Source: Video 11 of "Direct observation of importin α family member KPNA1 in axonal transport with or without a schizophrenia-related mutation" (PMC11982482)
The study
The authors film fluorescently tagged nuclear import factors in axons of cultured mouse dorsal root ganglion neurons, asking how the importin α KPNA1 behaves there and what a schizophrenia-related nonsense mutation (E448X) does.

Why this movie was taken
It compares the mutant with a version carrying an added nuclear export signal (NES), each co-expressed with a late endosome marker. Four greyscale strips show two axons, each in two channels. Top pair: EGFP-KPNA1 E448X above, mKO2-Rab7a (late endosomes) below. Bottom pair: EGFP-KPNA1 E448X-NES above, mKO2-Rab7a below. Live confocal imaging at 37 °C, nominally about three frames per second. Clocks are min:sec; the top pair runs 00:00 to 01:37 and the bottom pair 00:00 to 01:29. Scale bars 10 µm. Which end of each axon faces the cell body is not stated.

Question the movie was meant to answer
How is each KPNA1 version distributed in the axon, and how do its signal and any movement relate to those of Rab7a in the same axon, with and without the NES?

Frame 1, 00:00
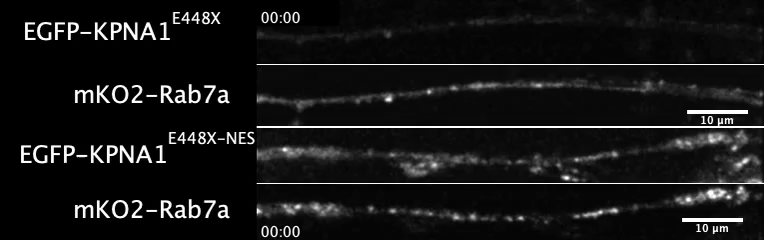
These are sensory axons, where microtubule motors haul late endosomes, marked here by Rab7a, mostly back toward the cell body, while soluble proteins spread more slowly. Importin α proteins such as KPNA1 carry NLS-bearing cargo into the nucleus with importin β, and in axons they can also join dynein-driven injury signalling. E448X cuts off KPNA1's C-terminal end, including the core of the region that binds its export factor CAS (tenth ARM repeat, PMC3218035), so the mutant probably gets trapped in the nucleus. The added NES offers a CRM1 exit route, testing whether restoring cytoplasmic supply restores axonal KPNA1 and any association with late endosomes.

At the start, the E448X axon holds only faint, fairly even KPNA1, though its Rab7a endosomes are plainly present as a chain of puncta; one KPNA1 spot coincides with a bright endosome. The E448X-NES axon carries stronger, granular KPNA1, concentrated in swellings where Rab7a also clusters, including around a ring-like endosomal structure. This fits better export, but expression level and display scaling could contribute. KPNA1-NES also fills patches beside the axon, perhaps neighbouring neurites or a supporting cell, where Rab7a is very weak. Whatever trace the Rab7a channel shows there could be EGFP bleed-through, but it is far too little to account for the bright Rab7a puncta in the axon. Overlap in one frame cannot show shared transport; that requires spots moving together.

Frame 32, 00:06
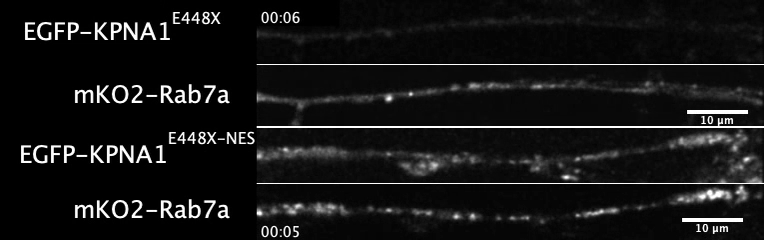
Late endosomes are already behaving in two ways: a few travel while most stay put. In the E448X axon, one small Rab7a endosome advances toward a bright, stationary one, covering about 2.5 µm in 6 s. Its average of roughly 0.4-0.5 µm/s, with brief hesitations, is consistent with motor-driven transport along microtubules, though the motor cannot be named because the cell body's direction is unknown. No KPNA1 E448X spot travels with it, even though its Rab7a is more than half as bright as that of the stationary endosome. The KPNA1 spot on the stationary endosome is dim but steady. If mKO2 were simply leaking into the EGFP channel, the traveller should show a spot too, so the stationary endosome probably does hold KPNA1, or some other green-fluorescent material such as autofluorescent lysosomal contents.

In the E448X-NES axon, Rab7a endosomes in the swellings jostle without clearly leaving, as if crowded or only briefly engaged by motors, while a few small ones shift along the shaft. KPNA1-NES granules stay in the same swelling and also rearrange, but sharing a compartment is not shared transport. The earlier ring now resolves into separate puncta, so it was probably a cluster of endosomes rather than one large organelle.

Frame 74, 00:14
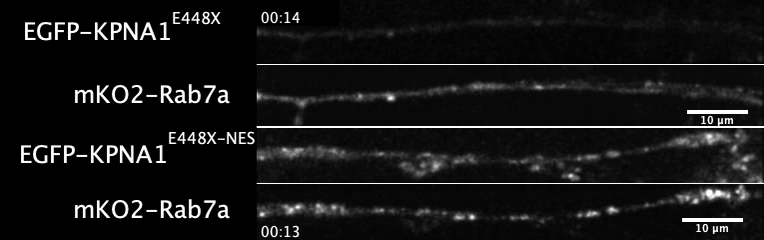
The travelling Rab7a endosome in the E448X axon passes the bright stationary one rather than ending there. It covers the last few micrometres at about 1.5 µm/s, reaches the parked endosome by about 00:08, sits against its far edge for some 3 s as a distinct bulge, and runs on from about 00:11. By 00:14 it is 4-5 µm beyond, so this looks like an obstacle or a brief docking, not fusion. It still carries no detectable KPNA1 E448X, while the parked endosome keeps its steady KPNA1 spot. That contrast makes mKO2 leakage a poor explanation for the overlap.

In the E448X-NES axon, KPNA1-NES now shows its first shared movements with late endosomes. From about 00:05 on that axon's clock, a KPNA1-NES spot leaves the large swelling with a small Rab7a endosome and moves about 4 µm down the thin shaft in 4 s, close to 1 µm/s, which is motor speed. It crosses another Rab7a endosome near 00:08-00:09, so its partner's identity is less certain after that. Elsewhere in the shaft, brighter matched pairs creep a micrometre or two, their two signals staying together. Inside the swelling, endosomes regroup into a bright cluster and a KPNA1-NES focus coincides with it from about 00:11, so a larger share of both pools stays in place.

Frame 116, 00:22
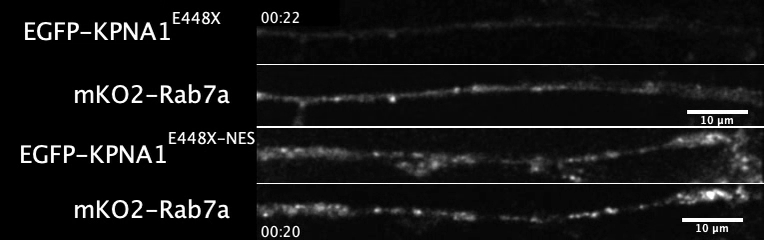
In the E448X-NES axon, a late endosome in the thin shaft keeps carrying KPNA1-NES away from the large swelling. The small Rab7a endosome covers about 2 µm between 00:13 and 00:18 on that axon's clock, at roughly 0.4-0.5 µm/s, with a KPNA1-NES spot centred on it throughout. Around 00:19 the pair turns back toward the swelling, still together. A reversal by both signals fits one organelle switching between opposing motors and is hard to produce by chance overlap. Matched pairs farther along the shaft also shift together, one of them by about 2 µm. In the swelling, Rab7a endosomes merge into a longer, unresolved cluster while KPNA1-NES remains enriched but less focal, so most of both pools stays put.

In the E448X axon, the bright endosome remains parked with its steady KPNA1 spot. The small traveller moves another 3-4 µm away from it by 00:22, in short steps with pauses. KPNA1 E448X is not detectable on it even while it pauses, so a lag between the two channels does not explain the absence.

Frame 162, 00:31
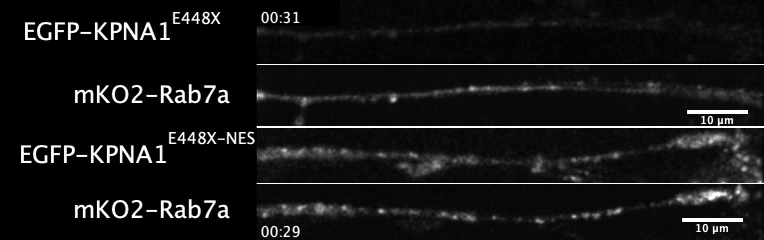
Two kinds of late-endosome movement now run side by side in the E448X axon. The small traveller that passed the parked endosome is still on its way: after a pause until about 00:24 it covers roughly 4 µm by 00:28, at about 1-1.3 µm/s, and slows at the branch point, creeping there to the end of this interval. It still has no KPNA1 partner. Farther along the axon, about 25 µm beyond the parked endosome on the side away from the branch point, a larger Rab7a body that had been still begins to move in the same direction from about 00:21, covering 2-3 µm at roughly 0.3 µm/s. A dim KPNA1 E448X spot moves with it. The mutant therefore can accompany a slow Rab7a-positive structure, although a cluster of organelles or a shifting pocket of cytoplasm would look the same.

In the E448X-NES axon, an isolated Rab7a endosome just outside a swelling sits nearly still until 00:25-00:26 on its clock, then edges about 0.7-1 µm away by 00:29. Its KPNA1-NES spot moves with it while a KPNA1-NES focus inside the swelling stays fixed, so whole-axon drift is unlikely. Inside the swelling, that KPNA1-NES focus overlies only a dim endosome, which argues against mKO2 leakage as the whole explanation. In the thin shaft, the pair that turned back reaches the large swelling's edge by about 00:27, still matched.

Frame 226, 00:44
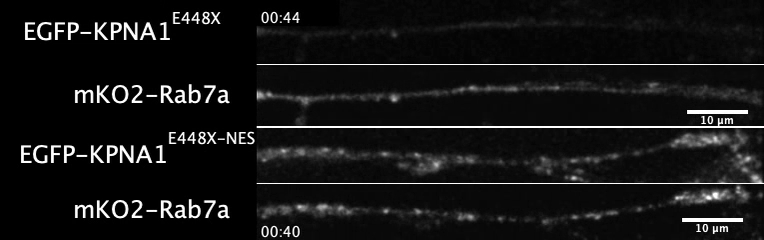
In the E448X-NES axon, KPNA1-NES rides with a late endosome over a long, continuous run. A bright Rab7a endosome breaks away from a small bead-like cluster about 00:28 on that axon's clock and travels along the thin shaft to the large swelling beside the Rab7a-poor patches, covering 8-9 µm by about 00:38. It averages nearly 1 µm/s with a short hesitation near 00:34, so it is motor-driven. A KPNA1-NES spot stays centred on it throughout, then both are lost among the swelling's contents. The KPNA1-to-Rab7a ratio differs widely between endosomes in this axon, so a fixed leakage from mKO2 does not explain the match. Inside the swelling, the dense Rab7a cluster loosens into separate endosomes and KPNA1-NES becomes more evenly granular, so the clustering is reversible rather than permanent fusion.

In the E448X axon, the small traveller leaves the branch point at about 00:33 after some 5 s of creeping there, stays on the main axon, and reaches the edge of view by 00:38-00:39. The branch was a brief pause, and the whole journey of about 27 µm was made without detectable KPNA1 E448X. The larger Rab7a body beyond the parked endosome slows to about 0.15 µm/s with its dim KPNA1 spot still on it, and the parked endosome keeps its own steady spot.

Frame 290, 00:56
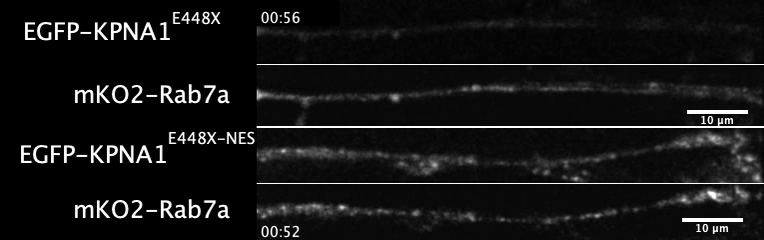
Late endosomes in the E448X-NES axon are regrouping within a region that holds most of them in place, which supports reversible clustering. In the swelling beside the Rab7a-poor patches, two bright foci at 00:40 on that axon's clock draw into a compact core by 00:42-00:44. This core persists but changes shape, becoming a short bar by 00:52; crowding or tethering is likelier than proven fusion. A KPNA1-NES focus overlies the core for much of this time, yet KPNA1-NES also spreads through the surrounding cytoplasm, so only part of it can be endosome-linked. From about 00:42 to 00:51, a faint matched pair creeps some 2 µm out of the swelling into the shaft, far slower than the run that entered it. That slow shared displacement fits weakly driven or tethered organelles and shows exchange between swelling and shaft in both directions.

In the E448X axon, the bright endosome remains parked with its dim, steady KPNA1 spot. The larger Rab7a body beyond it has almost stopped, and its KPNA1 E448X spot has stopped with it. Their shared slowing strengthens the case that both labels mark one structure.

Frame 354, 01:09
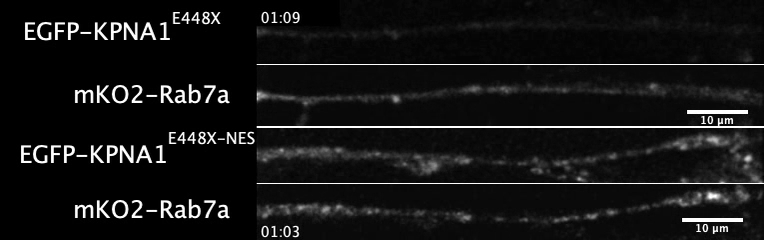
Late endosomes in the E448X-NES axon stay held as a group while their packing keeps changing, more like a tethered or crowded cluster than one fused organelle. In the swelling beside the Rab7a-poor patches, the core goes from a tilted bar with a looped tail at 00:52 on that axon's clock to a compact mass by 00:54, then a lengthwise bar by 00:57. It shifts little overall. A KPNA1-NES focus covers the core throughout and takes a similar elongated shape at 00:57-00:59, so this pool probably sits on or tightly between the endosomes.

Two small endosomes in the shaft behave differently. One runs about 3 µm toward the large swelling between 00:58 and 01:03 with a KPNA1-NES spot centred on it. Another, near the opposite end, runs 4-5 µm between 00:53 and 00:58 at nearly 1 µm/s with no clear KPNA1-NES peak. KPNA1-NES therefore accompanies some late endosomes, probably not all. In the neighbouring patches, a KPNA1-NES spot brightens until 01:01 and then dims with no evident Rab7a partner, so it can concentrate without Rab7a, or the spot may simply cross the focal plane.

In the E448X axon, the parked endosome's KPNA1 spot loses about a third of its brightness by 01:09, with Rab7a there also dimming, which may be focus or bleaching. No new KPNA1 E448X run appears.

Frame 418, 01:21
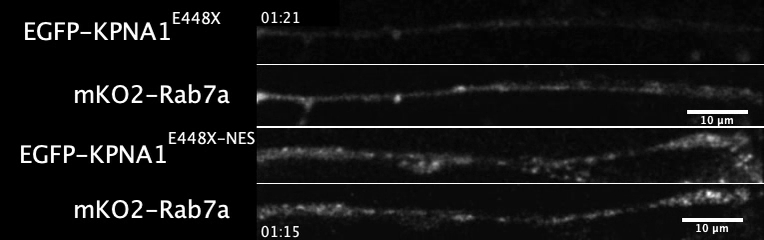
A late endosome in the E448X axon makes a short move and KPNA1 E448X moves with it. A faint Rab7a endosome first runs about 7 µm to join a stationary Rab7a body on the side of the parked endosome away from the branch point, between about 01:06 and 01:12. That body then shifts some 2 µm toward the parked endosome between 01:12 and 01:17, at about 0.5 µm/s, and stops as a brighter, more compact spot. A dim KPNA1 spot follows the body through the shift and stays on it. The newcomer may have brought motors or pushed the cluster along, which is a guess. The spot at the parked endosome is strong again by 01:21, so its weakening was temporary. From 01:12, another faint Rab7a endosome runs from the edge of view toward the branch point, opposite to the earlier traffic, and Rab7a brightens at the branch by 01:21.

In the E448X-NES axon, the endosome cluster stays in its swelling, shortening from a bar to a compact core by 01:09 on that axon's clock, then appearing more granular by 01:15. KPNA1-NES remains enriched over it. Between 01:03 and 01:10, a faint Rab7a endosome crosses almost 4 µm of the shaft at about 0.5 µm/s with a weak KPNA1-NES spot on it. In the neighbouring patches, the bright KPNA1-NES spot persists until 01:05, then gives way to several smaller foci without evident Rab7a, so KPNA1-NES can cluster independently of these endosomes.

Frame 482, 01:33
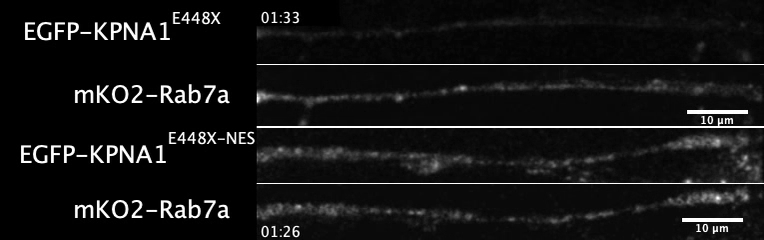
Late endosomes in the E448X-NES axon rebuild their cluster without leaving the swelling, again fitting loose crowding or tethering. Beside the Rab7a-poor patches, the compact Rab7a core holds until about 01:18 on that axon's clock, stretches into a bar by 01:21, then re-forms as a focus about 1 µm farther along by 01:24-01:26. The KPNA1-NES focus shifts by the same amount at the same time, as expected if that pool is attached to, or trapped between, the endosomes. In the shaft, two matched pairs move. One travels about 4 µm away from the swelling between 01:17 and 01:22 at nearly 1 µm/s, and another drifts about 2 µm between 01:14 and 01:20, with KPNA1-NES centred on each. Shared transport is therefore recurrent in this axon, at both motor-like and slower speeds. In the neighbouring patches, KPNA1-NES foci keep rearranging with little Rab7a.

In the E448X axon, the parked endosome stays in place but softens by 01:33, perhaps drifting out of focus, and its KPNA1 spot dims somewhat with it. At the branch point, Rab7a that gathered earlier separates from about 01:28: one endosome starts back toward the edge of view and another moves out on the far side of the branch point, with little or no KPNA1. The body that had shifted toward the parked endosome stays put, still KPNA1-positive.

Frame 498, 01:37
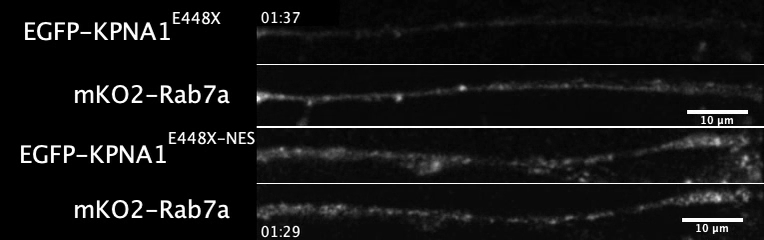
Late endosomes at the E448X axon's branch point go on separating slowly: one edges farther along the main axon toward the parked endosome, at a few tenths of a micrometre per second, while another lies on the opposite side of the branch. A small Rab7a signal also creeps away from the recently shifted, KPNA1-positive body toward the parked endosome, with a dim KPNA1 trace beside it. The parked endosome sharpens again by 01:35 and keeps its KPNA1 spot, so its softening was temporary, probably a focus change.

In the E448X-NES axon, the Rab7a core beside the Rab7a-poor patches stays put at its new site, flickering between a compact focus and a broader bar. KPNA1-NES remains enriched there, brightest near 01:28 on that axon's clock, in the same place as the endosomes. Their positions match but their brightness does not rise and fall in step, which fits loose association or a shared cytoplasmic pocket better than leakage.

Overall, KPNA1-NES is more abundant and repeatedly moves with late endosomes, consistent with restored cytoplasmic supply. The mutant without NES is sparse; it sits on a few parked or slowly moving Rab7a bodies but is undetectable on the one long-distance traveller. With one axon each, this difference could reflect supply as easily as binding.

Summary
Sensory axons move late endosomes along microtubules with motors, while importins can spread through the cytoplasm or join moving carriers. In the E448X axon, KPNA1 stayed faint throughout. One small Rab7a endosome made a stop-and-go journey of about 27 µm from 00:00 to 00:39, passing a bright parked endosome at 00:08-00:11, slowing at the branch point at 00:28-00:33 and leaving the view, with no detectable KPNA1. The parked endosome kept a dim but lasting KPNA1 spot. Two larger Rab7a bodies moved slowly with a dim KPNA1 spot on them, at 00:21-00:45 (about 0.3 µm/s, then slower) and 01:12-01:17 (about 0.5 µm/s). The parked endosome and branch point shifted together by about 1.5 µm, so the axon drifted slightly.

In the E448X-NES axon (its own clock), KPNA1 was stronger and granular, especially in swellings, where Rab7a endosomes clustered, loosened and regrouped with KPNA1-NES around them. Shared movements recurred along the shaft: out of the large swelling and back at 00:05-00:27, an 8-9 µm run into it at 00:28-00:38 (nearly 1 µm/s), and out again at 01:17-01:22. At least one Rab7a endosome ran without clear KPNA1-NES, at 00:53-00:58. The NES probably restores cytoplasmic supply through CRM1, but no nucleus is visible to show export.

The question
The movie answers much of it. Distribution differs clearly: E448X is faint and nearly even from 00:00 to 01:37, apart from a few spots on Rab7a bodies, while E448X-NES is stronger, granular and often matched to Rab7a. With the NES, KPNA1 moves with some late endosomes, best shown by the 00:28-00:38 run and by a pair that reverses together around 00:19. Without it, KPNA1 is absent from the fast traveller but present on parked and slow bodies. Simple mKO2 leakage is unlikely: the traveller's Rab7a is bright yet its KPNA1 signal is zero within error, and in the NES axon the ratio of the two signals varies widely. Autofluorescent lysosomal material, or two labels sharing a crowded pocket, remain possible for the dim E448X spots. The study's companion movie with mCherry-tagged versions (Video 10) likewise shows almost no axonal E448X and granular E448X-NES. With one axon each here, unequal expression and unknown polarity, neither the size of the NES effect nor retrograde direction is proven.

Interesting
1. KPNA1 E448X marks parked and slow Rab7a bodies (00:21-00:45, 01:12-01:17) but not the endosome that crosses the field by 00:39. The slow bodies may be older, degradative organelles or clusters that trap the mutant, or simply autofluorescent. I am confident of the difference in this axon, not its meaning; LysoTracker, an untransfected control and many more travellers would test it.

2. Endosomes in the E448X-NES swelling repeatedly pack and loosen, notably at 00:40-00:44 and 01:18-01:26 on its clock, and the KPNA1-NES focus shifts with them. This could reflect reversible tethering or microtubule crowding. I am fairly sure of the rearrangement, not the cause; correlative electron microscopy and microtubule labelling would test it.

3. KPNA1-NES forms changing foci in neighbouring patches with very little Rab7a signal, including a spot brightening until 01:01. It may bind other organelles or form assemblies, those cells may lack mKO2-Rab7a, or they may be autofluorescent. I am confident of the mismatch, not its meaning. Staining endogenous Rab7 and other organelles, plus photobleaching recovery, would help.

4. The E448X axon's branch point is a brief stop rather than an end: the traveller slows there for about 5 s, and from about 01:28 endosomes leave it in opposite directions. Branches may be places where carriers change tracks. A few events make this tentative; tracking many endosomes with labelled microtubules, in axons of known polarity, would test it.

